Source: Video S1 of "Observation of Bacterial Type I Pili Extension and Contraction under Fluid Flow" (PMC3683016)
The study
The authors let uropathogenic Escherichia coli attach to a surface in a parallel plate flow chamber, change the flow rate with a syringe pump, and track bacterial position to study the mechanics of type I pili, thin protein tethers (about 7 nm wide and 1 µm long when coiled) ending in the adhesin FimH.

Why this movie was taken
It shows one attached bacterium while the flow is changed. The chamber floor is a plastic dish coated with ribonuclease B, a mannose receptor for FimH, usually at 0.02 µg/mL so that few bacteria attach. Imaging is grayscale on an inverted optical microscope, without fluorescent markers; the tracking method treats the darkest pixels as the bacterium. Single panel with black side borders. Recordings were made at 17 or 5 frames per second; which applies here, the playback speed, scale, flow direction and times of flow changes are not given. Shear stresses in the related experiment ranged from about 0.02 to 0.72 pN/µm²; whether this is the same recording is not stated.

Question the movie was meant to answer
Does the position of an attached bacterium change when the flow changes, and if so in which direction, how far and how fast?

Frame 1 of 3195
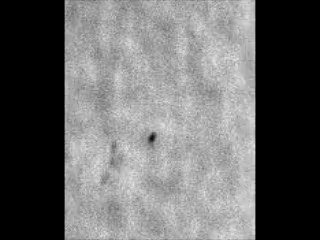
A single uropathogenic E. coli cell lies on or just above a floor coated with ribonuclease B, whose mannose-bearing sugars are the ligand for FimH at the tips of its type I pili. The cell is the compact, slightly elongated dark body, and it appears alone, as expected if sparse receptor lets few bacteria attach. Its pili, at about 7 nm wide, are far too thin to see, so the cell body must serve as the reporter of what the tethers do.

In flow, fluid drag pushes the cell downstream and taut pili hold it back. From other work, the pilus shaft is a helical coil of FimA subunits that uncoils under enough force and recoils when tension falls, while FimH–mannose bonds can last longer under tension. Changing the flow therefore tests whether the tether yields: uncoiling should let the cell shift downstream and recoiling should bring it back, whereas bond rupture or slack pili swinging round could also move it.

This one frame gives a starting position, but not the flow, the tether tension or even proof of attachment. The fainter dark patches nearby are probably surface features or defocused material; if they stay fixed, they can separate true cell movement from stage drift.

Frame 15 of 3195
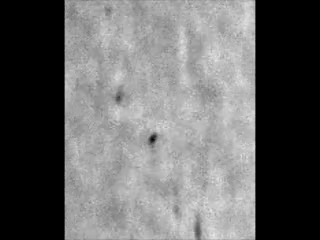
The attached E. coli cell holds its place while unbound bacteria are carried past it. The cell keeps nearly the same position and tilt, and any shift is about a tenth of its length, too small to call tether extension. The fainter dark bodies, by contrast, disappear from their first positions and others turn up elsewhere, several drawn out along the same axis. They are probably unbound bacteria slightly above the focal plane, smeared during exposure. This corrects my earlier suggestion that they might be fixed surface features; they cannot serve as a drift reference.

The contrast makes attachment more convincing, with FimH-tipped pili the likely anchor, although nonspecific sticking would look the same. The passing bacteria shift one way along the chamber's long axis in this view, mostly by a few cell lengths every six frames and never clearly backward. That sets the downstream direction, so a later move of the attached cell can be read as yielding to drag or pulling against it. No flow change can be identified, so the position serves as a short baseline.

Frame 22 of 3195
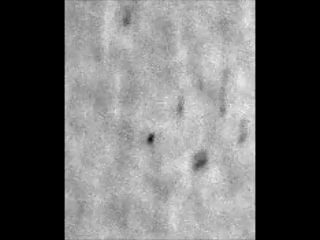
The attached E. coli cell stays held near the same spot while the fluid carries other bodies past, and nothing yet looks like a tether lengthening under drag. Its centre shifts by about a fifth of its length, mostly across the axis along which the passing bodies are drawn out, with little displacement along it. Pilus uncoiling should move the cell downstream, so this small sideways shift fits better with the cell rocking or swinging on its pili, probably from Brownian motion. Stage drift is unlikely, because the fixed background pattern does not move with it.

The passing bacteria are again replaced within a few frames, several remain stretched, and they still advance in the same direction, so flow continues. One larger, blurred body beside the attached cell is probably a bacterium above the focal plane; one sighting cannot show whether it is binding. No change in flow rate can be identified. The sideways shift mainly gives a sense of the positional jitter that a real flow response must exceed.

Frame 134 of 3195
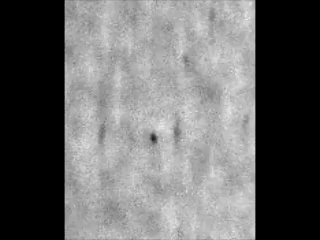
The attached E. coli cell stays anchored but turns on its attachment. Its centre remains within a fraction of a cell length, with no lasting shift along the flow axis, while its long axis swings gradually, passing through alignment with that axis to a slight tilt the other way. A cell held by a few flexible pili, or near one pole, could pivot like this under Brownian and fluid torque without its tethers lengthening. A cell stuck flat along its whole side should turn less freely, so the swing modestly favours a compliant attachment, though rolling or a small height change could also alter its outline.

Stretched bodies keep being replaced, so flow continues, with no recognisable change in rate. The large blurred body beside the cell is gone, so it did not bind lastingly there. I also overgeneralised earlier: one broad, faint patch stays put, so not all faint features are passing bacteria. It could be a rough drift check if it lies on the dish rather than in the optics.

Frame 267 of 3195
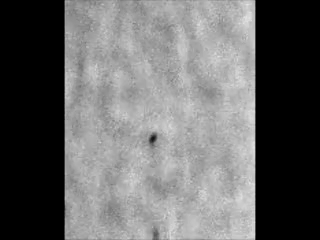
The attached E. coli cell swings back to its earlier tilt and then largely keeps it, still anchored at the same place. The return comes early in the interval, and afterwards its long axis only wavers. Reversible turning without lasting displacement fits a cell pivoting on a few pili, moved by Brownian and fluid torque, better than one rolling progressively along the floor. It gives no sign that pilus shafts have uncoiled or recoiled.

Midway an unbound bacterium drifts past and briefly overlaps the upstream pole, making the attached cell look longer along the flow axis. The passer lies upstream just before and a body probably corresponding to it lies downstream just after, while the attached cell is left where it was, so this is neither tether extension nor a new binding event.

The broad faint patches also stay put, so large stage drift is unlikely. Distinct passing bacteria become fewer late in the interval and some faint streaks look long. Faster flow could smear them more, but fewer bacteria near focus would look similar, so a flow change remains unproven.

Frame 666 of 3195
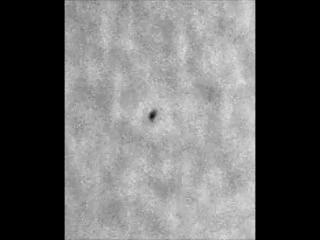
The attached E. coli cell is dragged downstream to a new holding position, the first displacement large enough to suggest that its tethers yielded. It shifts about two body lengths, almost entirely along the flow axis and in the direction in which passing bacteria had been moving. Nearly all of this takes about a dozen frames, and in one view the cell is smeared between its old and new positions. The broad faint patches stay put, which argues against stage drift.

Distinct passing bacteria disappear at the same moment, as expected if faster flow smears them beyond recognition. Higher drag therefore probably uncoiled the pilus shafts until the longer tethers, perhaps shared among several pili, balanced the load. The cell then wanders only about a quarter as much as before, both along and across the flow, as a cell on taut tethers should.

About three-quarters of the way through, the cell slips back upstream by about an eighth of its length and stays there, while the flow still smears everything; probably a slight fall in drag lets a little of the shaft recoil. The main shift probably exceeds what a 1 µm coiled pilus gives by swinging from slack to taut, but detachment and rebinding could also produce it. A return when the flow changes back would favour uncoiling.

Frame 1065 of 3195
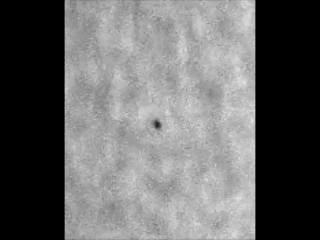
The attached E. coli cell is pulled partway back upstream, probably because drag falls and some of its pilus shafts recoil, and it then swings on the eased tethers. For the first third of the interval it holds its position and tilt, then shifts about three-quarters of a body length against the flow within about twenty frames, and holds that new axial position. Broad faint patches stay put, so this is not stage drift.

Faint, long streaks of passing bacteria appear as the step occurs, though compact bodies do not. Flow has therefore probably dropped to an intermediate rate: slower than when nothing could be seen, still fast enough to smear each bacterium. A slipped FimH bond should let the cell move downstream, not upstream, so partial recoil fits better. The remaining drag then keeps the tethers from closing further.

Only after the step does the cell body tip to the opposite tilt, look shorter at times and shift sideways by about a third of its length. Its wandering also grows again. Lower tension probably lets the cell pivot between pili attached at different places on its body, although one tether letting go could do the same.

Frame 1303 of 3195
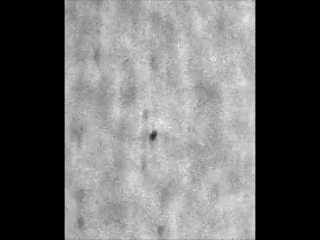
The attached E. coli cell is drawn further back upstream, probably because drag falls again and its pili recoil. It first holds its place, then moves nearly one body length against the flow, covering most of this in the middle of the interval before slowing to a creep. The fixed faint patches rule against drift.

Passing bacteria become recognisable again, first mainly as long streaks and later as compact bodies, all moving opposite to the cell, as expected if the fluid slows. A pilus recoils when tension drops below what holds its helix open, so a gradual approach to a new balance suits recoiling better than an abrupt bond rupture. Because the cell moves against the current, fluid drag alone cannot push it there, and slippage downstream is excluded; something attached to it must be shortening. Together with the previous step, this undoes about five-sixths of the first large shift.

Just before the axial move, as the streaks strengthen, the cell also swings to the opposite tilt and moves sideways by about a third of its length, probably as load redistributes among its tethers.

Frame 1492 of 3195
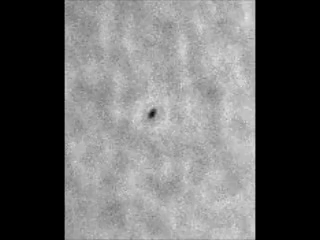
The E. coli cell yields again, probably because renewed drag uncoils its pili and lets it move downstream. While compact or slightly streaked bacteria pass by, the cell holds its place along the flow and only rocks sideways. As they become unrecognisable, which faster flow would cause by smearing them, it shifts most of the way in the same direction as the flow within about a dozen frames. It then covers a smaller remainder, reaching about two body lengths, and stops with almost no sideways shift. The faint background patches stay put.

This fast-then-slow approach to a stable stop fits shafts lengthening until the tethers share the load, since uncoiling should slow as tension per pilus falls. The cell stops within a few hundredths of a body length of its first extended position, and the shift is again paired with the loss of visible bacteria. That makes chance detachment and rebinding less likely, and favours the same anchors reopening their coils.

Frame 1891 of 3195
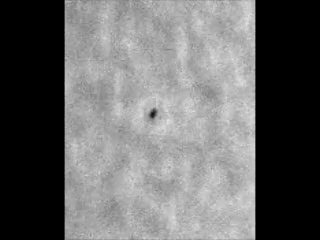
The E. coli cell holds steady throughout the interval, probably with drag balanced by lengthened, taut pili. It makes no step along the flow axis, and its sideways shift is less than a tenth of its length. Its wander is about a quarter of that seen when bacteria pass slowly. Distinct passing bacteria remain unrecognisable, consistent with sustained fast flow, though not proof of it.

This plateau is informative. If FimH bonds were letting go one after another, or the cell were sliding along the floor, continued high drag should keep moving it downstream. Instead, it stops, as expected once each pilus carries too little tension to uncoil further, with the bonds still holding. Optical-tweezers work puts the steady unwinding force of one type 1 pilus near 30 pN (PMC5798934), so a few pili sharing the drag could reach such a balance, although the force here is not measured.

The cell's tilt also only wavers, without the wider swings seen early on, which fits tight tethers restricting its pivoting. Another return when flow slows would test whether these shafts can still recoil.

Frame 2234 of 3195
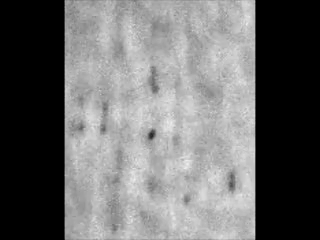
The E. coli cell is hauled back upstream, probably by recoiling pili, the return that repeated uncoiling and recoiling predicts. The cell holds its extended position at first, then shifts nearly two body lengths against the flow, more than half of it within the first thirty frames. It slows over the remainder and settles by about the middle of the interval, with little lasting sideways movement or change of tilt. Meanwhile passing bacteria become recognisable again as the move begins, as faint streaks and later as shorter bodies, moving the opposite way to the cell. The broad faint patches stay put.

The distance is nearly nine-tenths of the preceding extension, as it should be if the same anchors held and the FimA helices mostly reclosed; the slight shortfall may mean that remaining drag keeps some coils open. Moving against the current excludes slippage. Slack tethers swinging over would probably finish quickly, whereas this gradual approach over roughly a hundred frames suggests coils reforming against residual drag until forces balance. It is also far slower than the preceding extension. Chance detachment and rebinding would be unlikely to reproduce that distance.

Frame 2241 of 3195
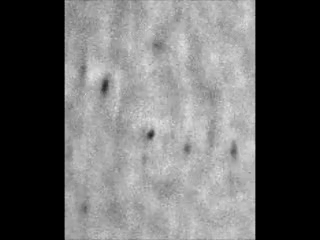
The E. coli cell stays at the position it reached after the return, probably because its recoiled pili now balance a weaker drag. It shows no step along the flow axis and keeps the same sense of tilt with only a brief waver, and it shifts sideways by only about a tenth of its length, within its usual jitter. Over so short a span this supports the idea that the cell has settled, but a very slow creep could still go unseen.

The unbound bacteria have been carried to new positions and look mostly compact or only briefly drawn out, so flow continues and is probably slow. Their identical positions in the later views do not mean flow has stopped, because the recording appears to repeat one image there. Taken together, the bodies are displaced in line with the flow axis by a few cell lengths from one image to the next, all toward the end to which the cell moves when it extends. The preceding return was therefore upstream.

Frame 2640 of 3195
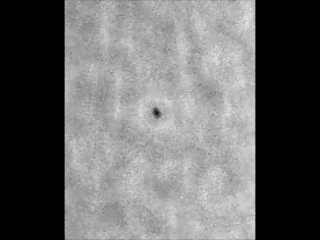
The E. coli cell extends again, probably because a third rise in drag uncoils its pili and lets it move downstream. It moves about two body lengths in the direction of flow, all between the first sixth and first third of the interval, then holds still. Passing bacteria remain recognisable until the step and vanish with it, as expected if faster flow smears them; the broad background patches stay put.

The distance slightly exceeds the preceding return, and the cell stops about a tenth of a body length from its earlier extended position. That favours the same anchors reopening their FimA coils over slipping and rebinding. The extension takes about twenty frames, with the cell smeared between its old and new positions in one view, whereas that return took roughly a hundred. Uncoiling under high drag therefore seems several times faster than recoiling.

Before the axial step, the cell moves sideways by about half its length and turns to the opposite tilt. It keeps that tilt and sideways offset through the step and then barely wavers. Loose tethers probably let it swing at low drag, and taut ones now hold it in the new orientation.

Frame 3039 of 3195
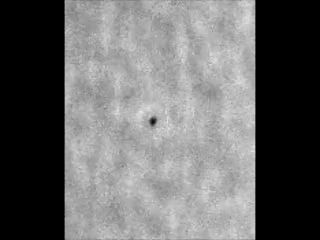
The E. coli cell probably recoils partway, as a moderate fall in drag lets some FimA coils close while the remaining drag keeps the pili partly extended. Early on it eases upstream by about a tenth of its length and stays there while passing bacteria are still unrecognisable. It holds this position for over half the interval, then shifts roughly two-thirds of a body length against the flow, quickly, and stops. The broad background patches stay put. A few faint, long streaks can be made out as it moves and afterwards but no compact bacteria, which suggests flow that is slower yet still fast.

Only after the axial move does the cell flip its tilt, look shorter and shift sideways by over a third of its length, probably pivoting or tipping as tension on its tethers eases. The tilt briefly flips back once more. The same sequence, with much the same distance, followed the first large displacement. That repeat argues against a tether letting go there, since a broken bond would be unlikely to reproduce it. Because the movement is upstream, further slippage under drag cannot explain it.

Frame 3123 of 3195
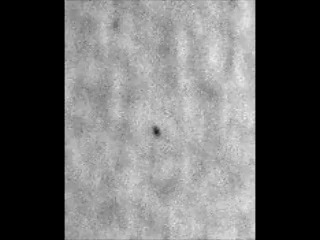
The E. coli cell is probably recoiling further as drag falls again, more of its FimA helices closing and pulling it upstream. It holds the partly extended position for the first half of the interval while its tilt straightens, then moves nearly one body length against the flow and about a third of a length sideways, ending with the opposite tilt. The axial move is spread over the second half and may not be finished. A streaked passing bacterium and then a more compact one become recognisable during the move, as expected if flow slows, while the broad background patches stay put.

This repeats the earlier two-stage sequence: a short step while bacteria were still smeared, then a creep of about one body length once they could be seen. Both moves oppose the extension and undo about four-fifths of it. The return that followed a direct fall in flow had no halfway stop, so the stages here probably follow the flow. A tether that shortens in stages as drag drops fits recoiling better than chance rebinding, and the upstream direction rules out steady slippage.

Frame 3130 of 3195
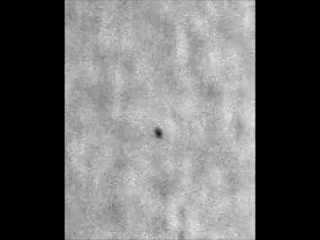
The E. coli cell nearly holds its place, probably close to a balance between its shortened pili and weaker drag. Its centre moves only about an eighth of a body length along the flow axis and about a fifth sideways, mostly within the first two frames. The axial part is close to its usual jitter, so it is too small to claim as more recoiling. The cell keeps its tilt but looks rounder, and the sideways drift probably reflects rocking or tipping on slackening tethers.

The compact passing bacterium is carried away within two frames, and faint, drawn-out bodies appear elsewhere, so flow continues, though its rate cannot be judged. The broad background patches stay put.

A thin line seems to leave one pole in the last view, but it should not be read as a pilus: a 7 nm shaft is invisible here, and similar lines away from the cell suggest a compression artefact.

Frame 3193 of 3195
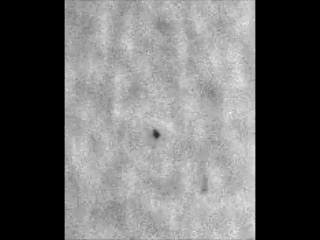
The E. coli cell wanders on its tethers, probably because its recoiled pili hold it loosely under weaker drag. Its centre strays sideways by about a third to two-fifths of a body length midway, then largely returns. Axial excursions stay within about a quarter to a third of a length, ending perhaps a fifth of a length further upstream, which is close to the jitter, and the tilt only briefly straightens. This mobility, unlike the steadiness at full extension, fits slacker pili; the recoil is probably nearly finished.

Passing bacteria are recognisable again as short streaks or compact bodies, supporting slower flow, and they still travel in the same direction as throughout the movie.

Across the movie, the cell shifts about two body lengths downstream each time passing bacteria vanish into blur and moves back upstream each time they reappear. Reversible movement against the current favours pilus uncoiling and recoiling over slipping bonds. Extension was several times faster than return, but without a time scale or measured force, neither absolute rates nor the tether mechanism is proven.

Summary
The uropathogenic E. coli cell behaves as if held by extensible, reversible tethers, probably type I pili bound through FimH to mannose. Drag would uncoil the FimA helices and let the cell move downstream; lower drag would let them recoil and pull it back upstream.

From frame 1 to 267 the cell pivoted in place while unbound bacteria passed, all in one direction along the flow axis. It shifted about two body lengths downstream near frame 300, as passing bacteria became unrecognisable, probably because faster flow smeared them. It returned upstream in a quick partial step near frame 820 and a slower creep from about frame 1120, extended again near frame 1400 and held until about 1980. A second return, without a halfway stop, was nearly complete by about 2110. A third extension came near frame 2340, and a staged return near frames 2900 and 3090. The cell ended about a third of a length short of its starting axial position and a similar distance to one side. The unknown frame rate prevents conversion to seconds.

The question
Largely yes. The attached cell moves almost entirely along the flow axis, by about two body lengths, repeatedly and mostly reversibly: compare frames 1 and 267 with 1492 and 2640, then 3193. Broad background patches stay put, so this is not stage drift. Direction can be read from the passing bacteria: the cell extends the way they travel and returns against them, so slippage cannot explain the returns. The moves coincide with passing bacteria becoming unrecognisable or recognisable, and the partial returns with faint long streaks, which suggests faster flow for extension and slower or intermediate flow for return. Extension took about a dozen to twenty frames, whereas the unbroken return took roughly a hundred. Flow rate itself, distance in micrometres, speed in real time and the molecular mechanism are unresolved.

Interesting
The extended positions in frames 1492 and 2640 agree along the flow axis to about a tenth of a body length, and the first two extensions agree more closely still. The same anchors may have survived the cycles, with similar tension per pilus each time. At full extension the cell also wanders only about a quarter as much as in slow flow, as taut tethers would allow. Confidence is moderate. Many repeated cycles, with and without soluble mannose to block rebinding, would test this.

The cell switches between two opposite tilts with a sideways offset, notably after each partial return and before the third extension, which it completed in the other tilt. Load may pass between pili attached at different places on the body. Confidence in the switching is fairly high, but low in its cause, since tipping could contribute. Fluorescent pili or cells with few pili, imaged at higher resolution, could test it.

Two returns came in two stages, a short step and then a creep, while the other had no halfway stop. The passing bacteria changed in the same two stages, so flow was probably lowered in steps, and the cell settled at an intermediate extension for intermediate drag. Type 1 pili can also recoil at two different forces (PMC5719983), which could contribute. Small lasting upstream shifts of about a tenth of a length within the fast-flow periods may be responses to slight falls in flow. Confidence is moderate for stepped flow and low for the rest. Synchronised pump records and a pilus mutant with altered uncoiling would separate these.

